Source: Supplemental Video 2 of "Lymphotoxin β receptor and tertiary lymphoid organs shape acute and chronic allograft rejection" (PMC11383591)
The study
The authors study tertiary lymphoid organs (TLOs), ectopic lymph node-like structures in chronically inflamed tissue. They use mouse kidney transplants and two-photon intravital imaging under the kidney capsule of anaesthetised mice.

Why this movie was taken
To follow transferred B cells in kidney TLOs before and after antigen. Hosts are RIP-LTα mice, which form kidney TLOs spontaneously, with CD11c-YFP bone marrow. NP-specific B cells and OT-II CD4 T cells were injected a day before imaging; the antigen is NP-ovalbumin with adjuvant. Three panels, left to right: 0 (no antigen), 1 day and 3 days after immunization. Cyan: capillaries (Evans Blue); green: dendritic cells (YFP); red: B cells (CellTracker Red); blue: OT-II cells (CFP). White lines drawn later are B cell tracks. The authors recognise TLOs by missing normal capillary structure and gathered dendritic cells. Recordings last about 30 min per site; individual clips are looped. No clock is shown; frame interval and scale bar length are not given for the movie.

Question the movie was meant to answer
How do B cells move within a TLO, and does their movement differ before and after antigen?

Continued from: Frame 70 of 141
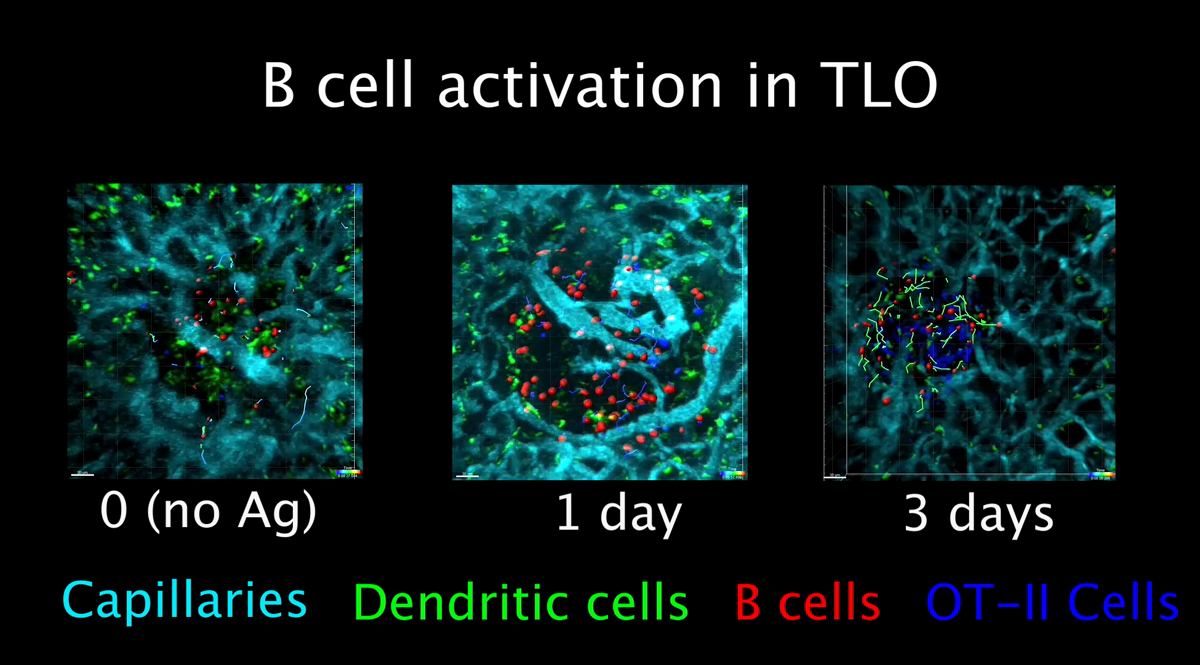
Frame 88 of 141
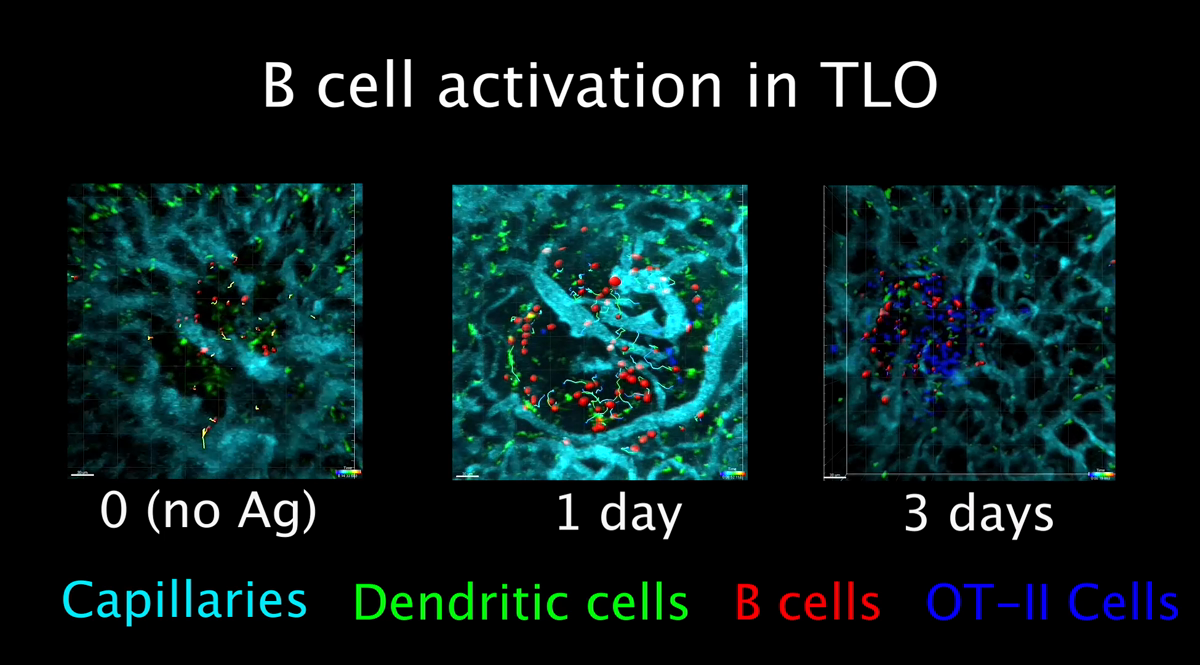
At 1 day, B cells are crawling vigorously within the TLO: long, looping paths fill the lower pocket and stretch toward the wide vessels, and many cells end up closer together along the pocket's inner and lower sides. Their approach from different directions argues against simple drift; shared chemokine or stromal cues probably keep them local, though antigen-driven attraction is unproven.

At 3 days, B cells turn repeatedly around the OT-II cluster until the clip restarts, erasing the tracks and abruptly redistributing cells. The B cell that ran to a neighbouring capillary stalls there before fading, so exit remains unproven.

Without antigen, core B cells barely travel; the outlying runner's long trail disappears, and a lower-margin cell keeps only a short one.

The trails show only recent movement, about the last five and a half minutes without antigen and at 1 day but only about the last two minutes at 3 days. The short trails at 3 days therefore understate how fast those B cells move, whereas the short core trails without antigen reflect real stillness.

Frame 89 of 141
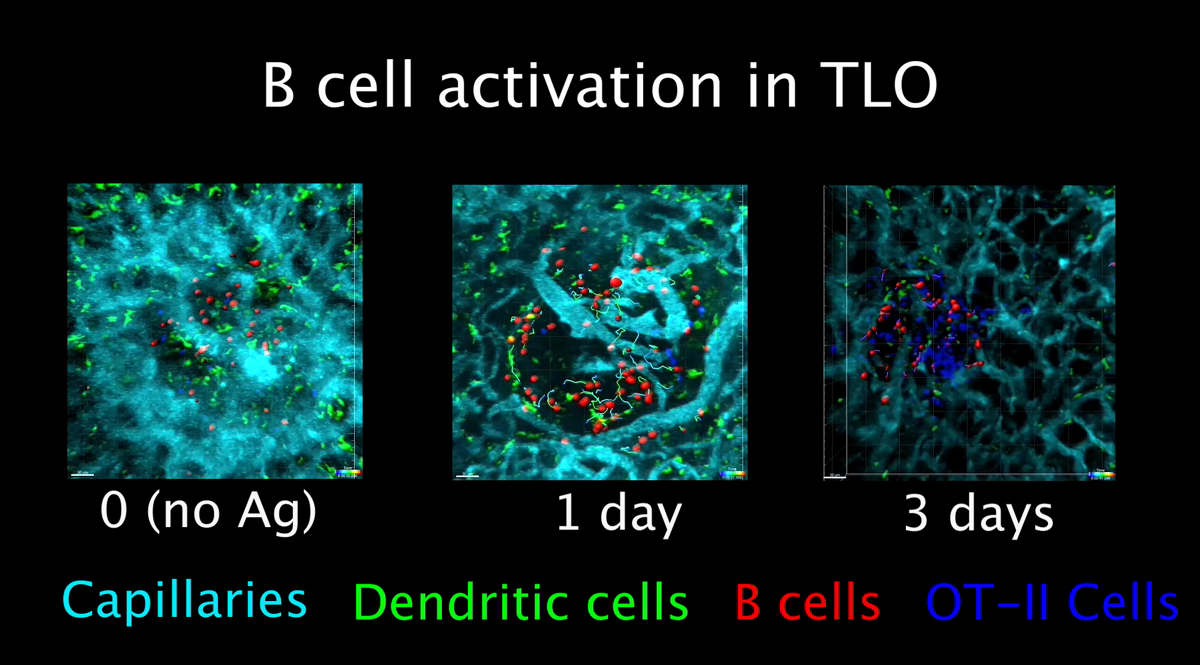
Without antigen, B cells again finish the displayed recording close to where they began, as expected if the TLO's core retains them. This clip now restarts, removing the tracks. The B cell on the central capillary border and the small group beside the brightest vessel occupy nearly the same places on both sides of the reset, though identity cannot be proven. Even beyond the lower margin, a tracked B cell ends near a starting B cell's position; if it is the same cell, it wandered locally rather than leaving. The upper-edge pair is elsewhere at the end, consistent with greater movement at the periphery.

The extra B cells, OT-II cells and surface dendritic cells return with the capillary haze, so they reflect recovered signal or depth, not recruitment.

At 3 days, short tracks begin again around the OT-II cluster in the replay. At 1 day, B cells advance only slightly and stay within the lower pocket. None of this adds independent evidence that antigen changes motility.

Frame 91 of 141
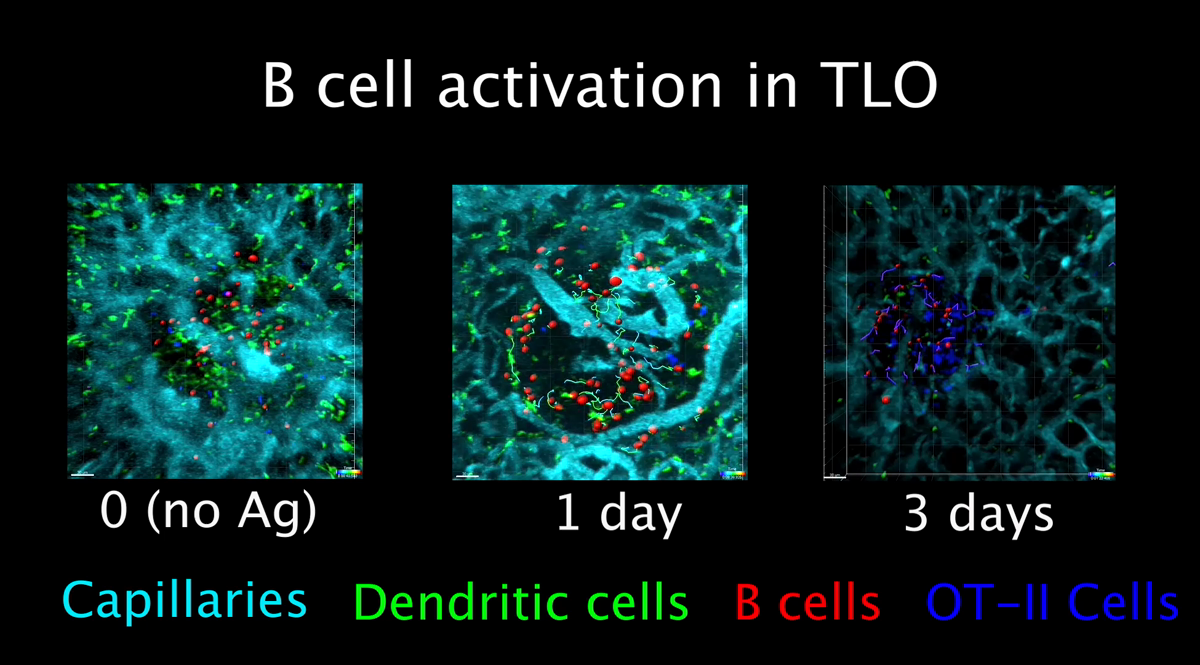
Without antigen, the replay again shows B cells holding station in the TLO's core while sparse OT-II cells change their surroundings more readily. The upper-pocket B cells keep nearly the same arrangement, although the upper-edge B cell bends and then rounds up, so local crawling or shape change continues there. An OT-II cell overlaps one core B cell in two successive views, and another now lies beside a B cell below the TLO. Without cognate antigen, these are probably brief scanning encounters, and depth overlap remains possible.

Dendritic cells emerge in the lower pocket and among the upper B cells as the capillary haze clears. This again favours a shared B cell–dendritic cell niche over strict separation, but it reflects recovered visibility, not recruitment.

At 3 days, bent tracks lengthen around the OT-II cluster as signal dims. At 1 day, B cells barely advance. These repeats add no independent evidence about antigen.

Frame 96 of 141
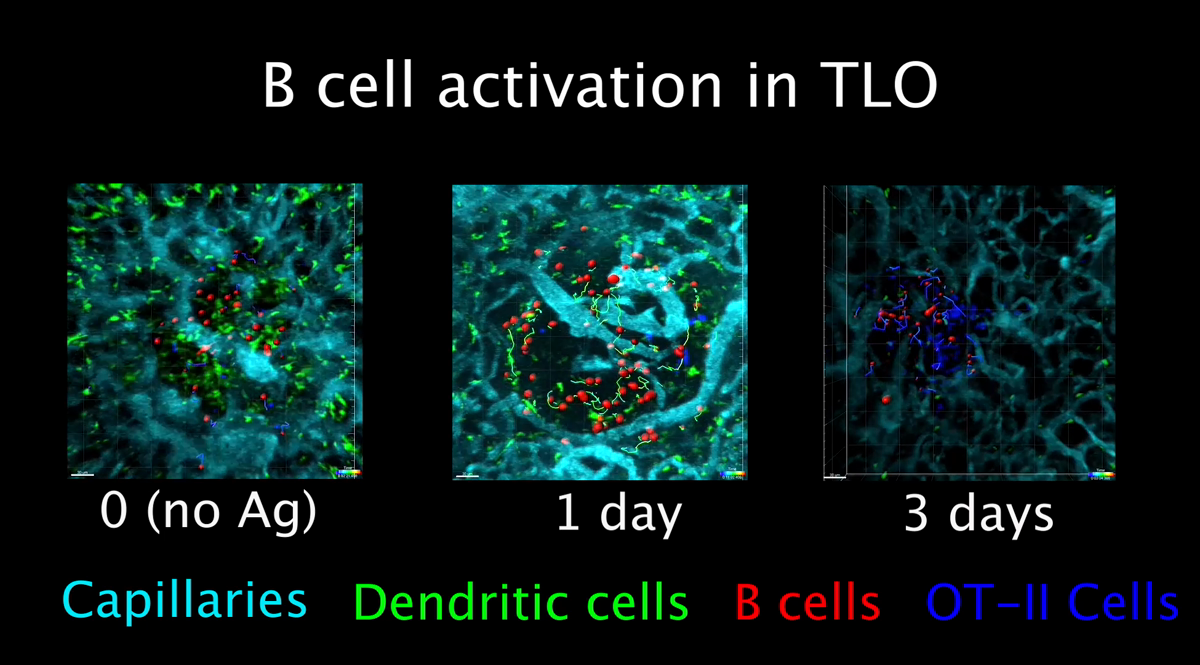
Without antigen, B cells in the TLO's core stay confined while those at its edges crawl, a contrast within one tissue that drift cannot explain. The upper-pocket B cells keep nearly the same arrangement among the dendritic cells, while the upper-edge pair draws together and partly separates, leaving a bent path. Below the TLO, one B cell moves outward and others make short turns. Core cells probably receive retaining chemokine or adhesion cues that outlying cells largely lack. The OT-II cell overlapping a core B cell separates at once, again suggesting scanning or depth overlap rather than stable help.

At 1 day, most B cells advance little, but one follows the TLO's margin down from the wide vessel to reach another B cell that has been sitting beside OT-II cells, and the two touch. This replays the meeting seen in the first loop.

At 3 days, B cells keep changing position around the OT-II cluster while the rounded cell below stays arrested. These replays confirm the local patterns but add no independent evidence for an antigen effect.

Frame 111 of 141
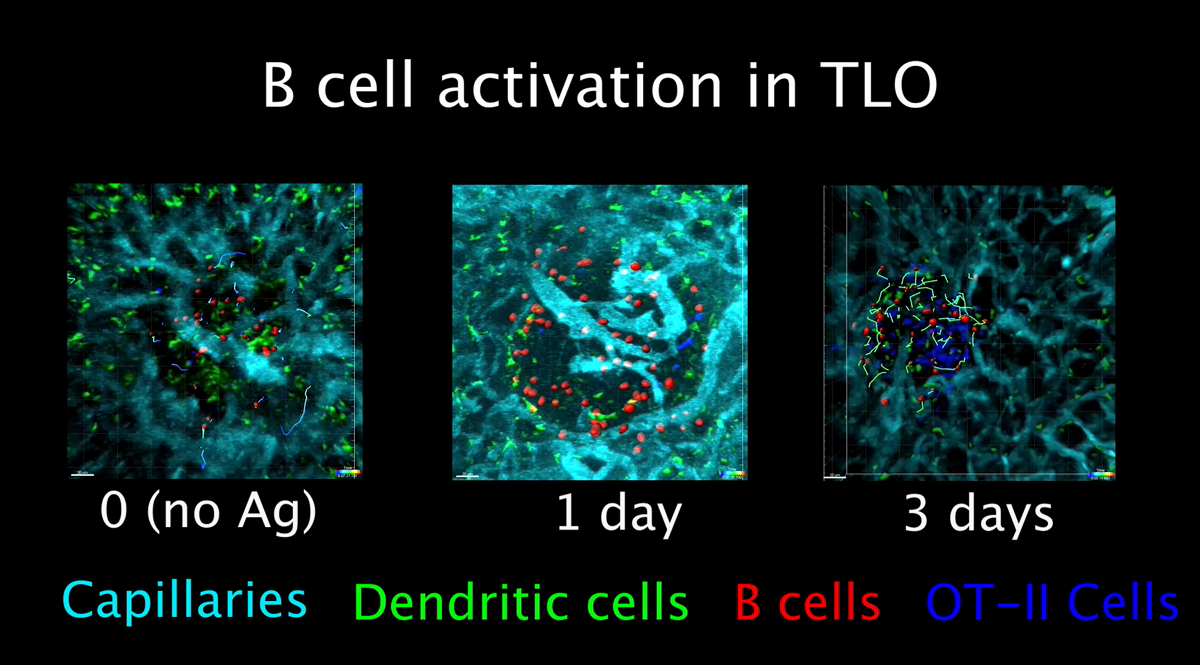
At 1 day, B cells finish the displayed recording still searching within the TLO. Beside the wide vessel two B cells pass each other: one leaves the OT-II cells it had stayed with and moves up along the margin, while the other continues down past it. In the last minute both lie against another OT-II cell at the vessel's edge, and B cell and OT-II signals overlap there. B–T encounters are thus repeated and can last minutes, though depth overlap remains possible. Another B cell disappears beneath the projected wide vessel and a B cell emerges beyond it; the straight track joining them spans frames with no visible cell, so its straightness says nothing about how the cell crawled. The clip then restarts, and the vessel outlines shift along with the cells, so the redistribution is not migration.

At 3 days, B cells turn repeatedly along one flank of the OT-II cluster and across its edge, while the rounded cell below stays arrested, so B cells have many chances to meet helper cells.

Without antigen, core B cells hold their places while the upper-edge and lower-margin cells run again. These replays add no independent evidence.

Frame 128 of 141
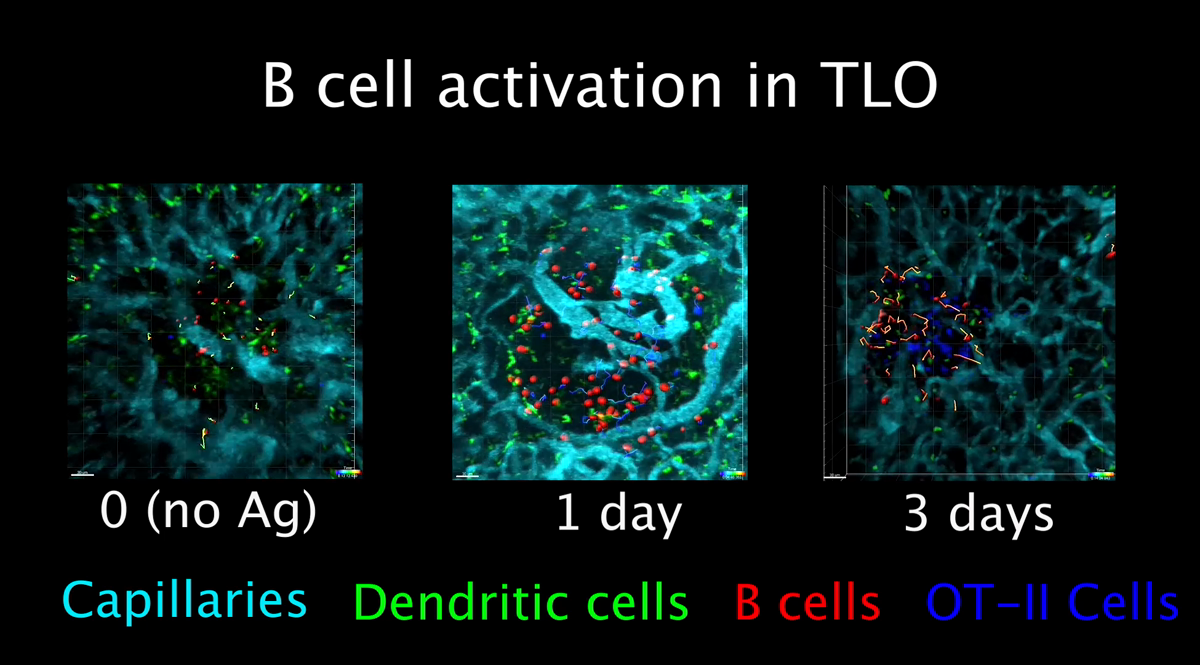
At 1 day, B cells keep reshuffling inside the lower pocket as the replay begins again. They bunch along the pocket's vessel-side edge and around its lower dendritic cells, then partly spread apart, leaving short, curved tracks. Bunching that forms and loosens fits crawling through a shared stromal or dendritic cell niche better than stable clustering. OT-II cells change shape and position more readily along the wide vessel.

At 3 days, B cells keep turning beside the OT-II cluster as its signal dims. One B cell at the far edge of the field comes into view on a capillary and crawls along the border, a couple of cell widths within about two minutes, as it also did in the first loop. It is too far away to be a tracked departure from the cluster, so crawling is not limited to the TLO and confinement describes most B cells, not all; it probably came from outside the field.

Without antigen, core B cells remain in place while the outlying runners' long recent-movement trails disappear. Antigen dependence remains unproven.

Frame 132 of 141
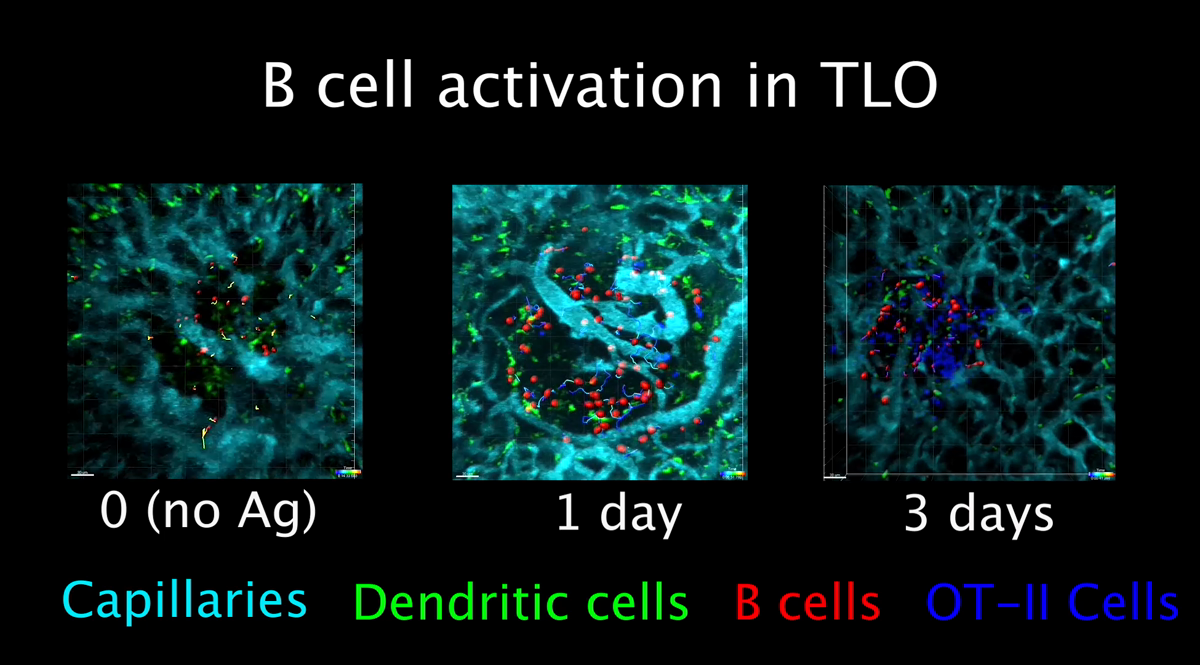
At 3 days, B cells finish another displayed recording still held around the OT-II cluster, and the clip restarts. At this clearer starting depth, B cells line the dendritic cell-rich flank and the cluster's opposite edge, with fewer in the brightest OT-II patch. The separation is only partial, because OT-II cells also extend in among the flank B cells. In lymph nodes, antigen-engaged B cells gather at the T cell border; a loose version of that is possible here, but this view cannot show cognate contact. B cells then shift and short tracks regrow, while the OT-II cells dim together with the capillaries, so the cluster is not truly thinning.

A B cell also sits at the far field edge at the start, near where one was last seen, and within a minute it slips toward the border again. B cells therefore move in and out of the field there, and identity across the restart cannot be proven.

At 1 day, B cells reshuffle slightly within the lower pocket. Without antigen, core B cells hold their places and the lower-margin cell keeps its trail. This is replay, not new evidence about antigen.

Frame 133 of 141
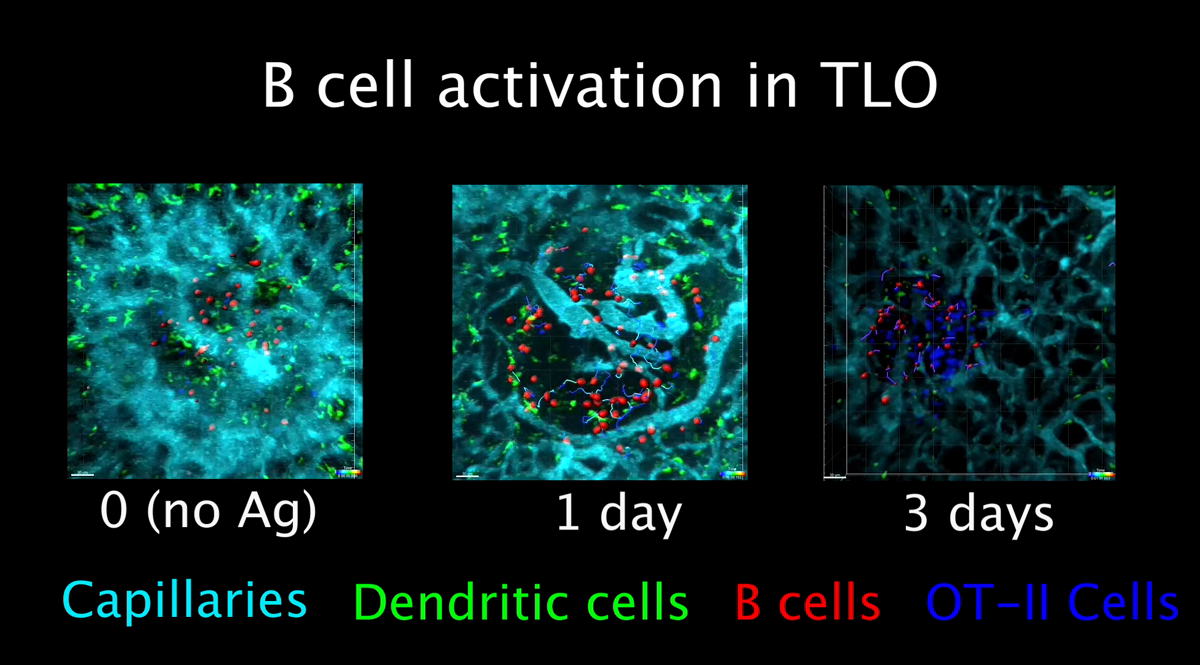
Without antigen, even an outlying B cell seems tethered to the TLO. At the end of the displayed recording, the long trail below the lower margin has its older part farther out and its newer part nearer the TLO, so the most recent net movement in this outlying group is inward. Earlier in the same clip, the lowest B cell could be followed continuously as it moved out, turned, and crawled back. Such a return could reflect chemokine cues reaching past the margin, or just random turning. When the clip restarts, a B cell sits near the trail's end, but identity cannot be carried across the reset. The B cells and OT-II cells that reappear do so with the capillary haze, so they are not arrivals.

At 3 days, short, bent tracks regrow along the dendritic cell-rich flank of the OT-II cluster, while the rounded B cell below stays put. OT-II cells and capillaries dim together, so the cluster's thinning remains optical. At 1 day, B cells barely advance. This is replay, not new evidence about antigen.

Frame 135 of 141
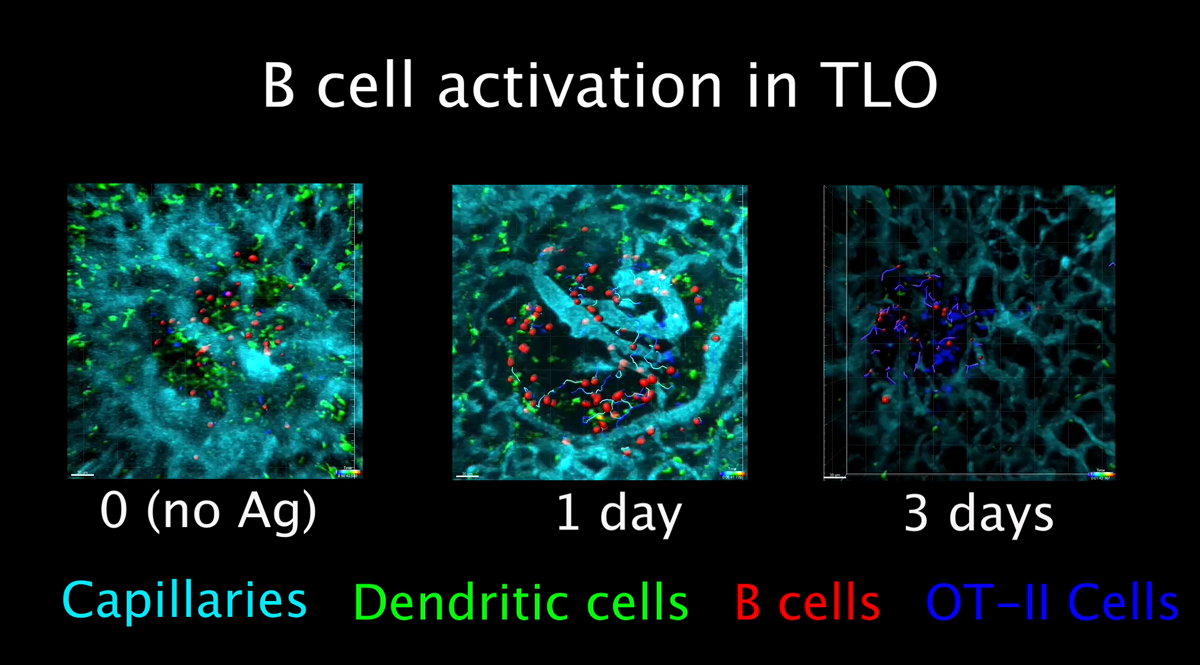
Without antigen, the T cell seems to make the approach when B and T cells meet. An OT-II cell starts just beside a nearly stationary B cell in the upper pocket, then lies over it for two successive views. This fits T cells searching faster than B cells, as in lymph nodes. It is the same brief overlap seen in earlier loops, and because no NP-ovalbumin has been given, scanning or chance alignment in depth is likelier than cognate help.

The other core B cells keep their spacing, while the upper-edge B cell bends and then rounds up, so cells that hardly travel can still remodel their shape. The dense dendritic cell mesh of the lower pocket reappears as the capillary haze clears, which is recovered visibility rather than recruitment.

At 3 days, kinked tracks lengthen around the OT-II cluster and the rounded B cell below it stays put, while dimming hides many B cells. At 1 day, B cells shift only slightly within the lower pocket. This is replay and adds no independent evidence about antigen.

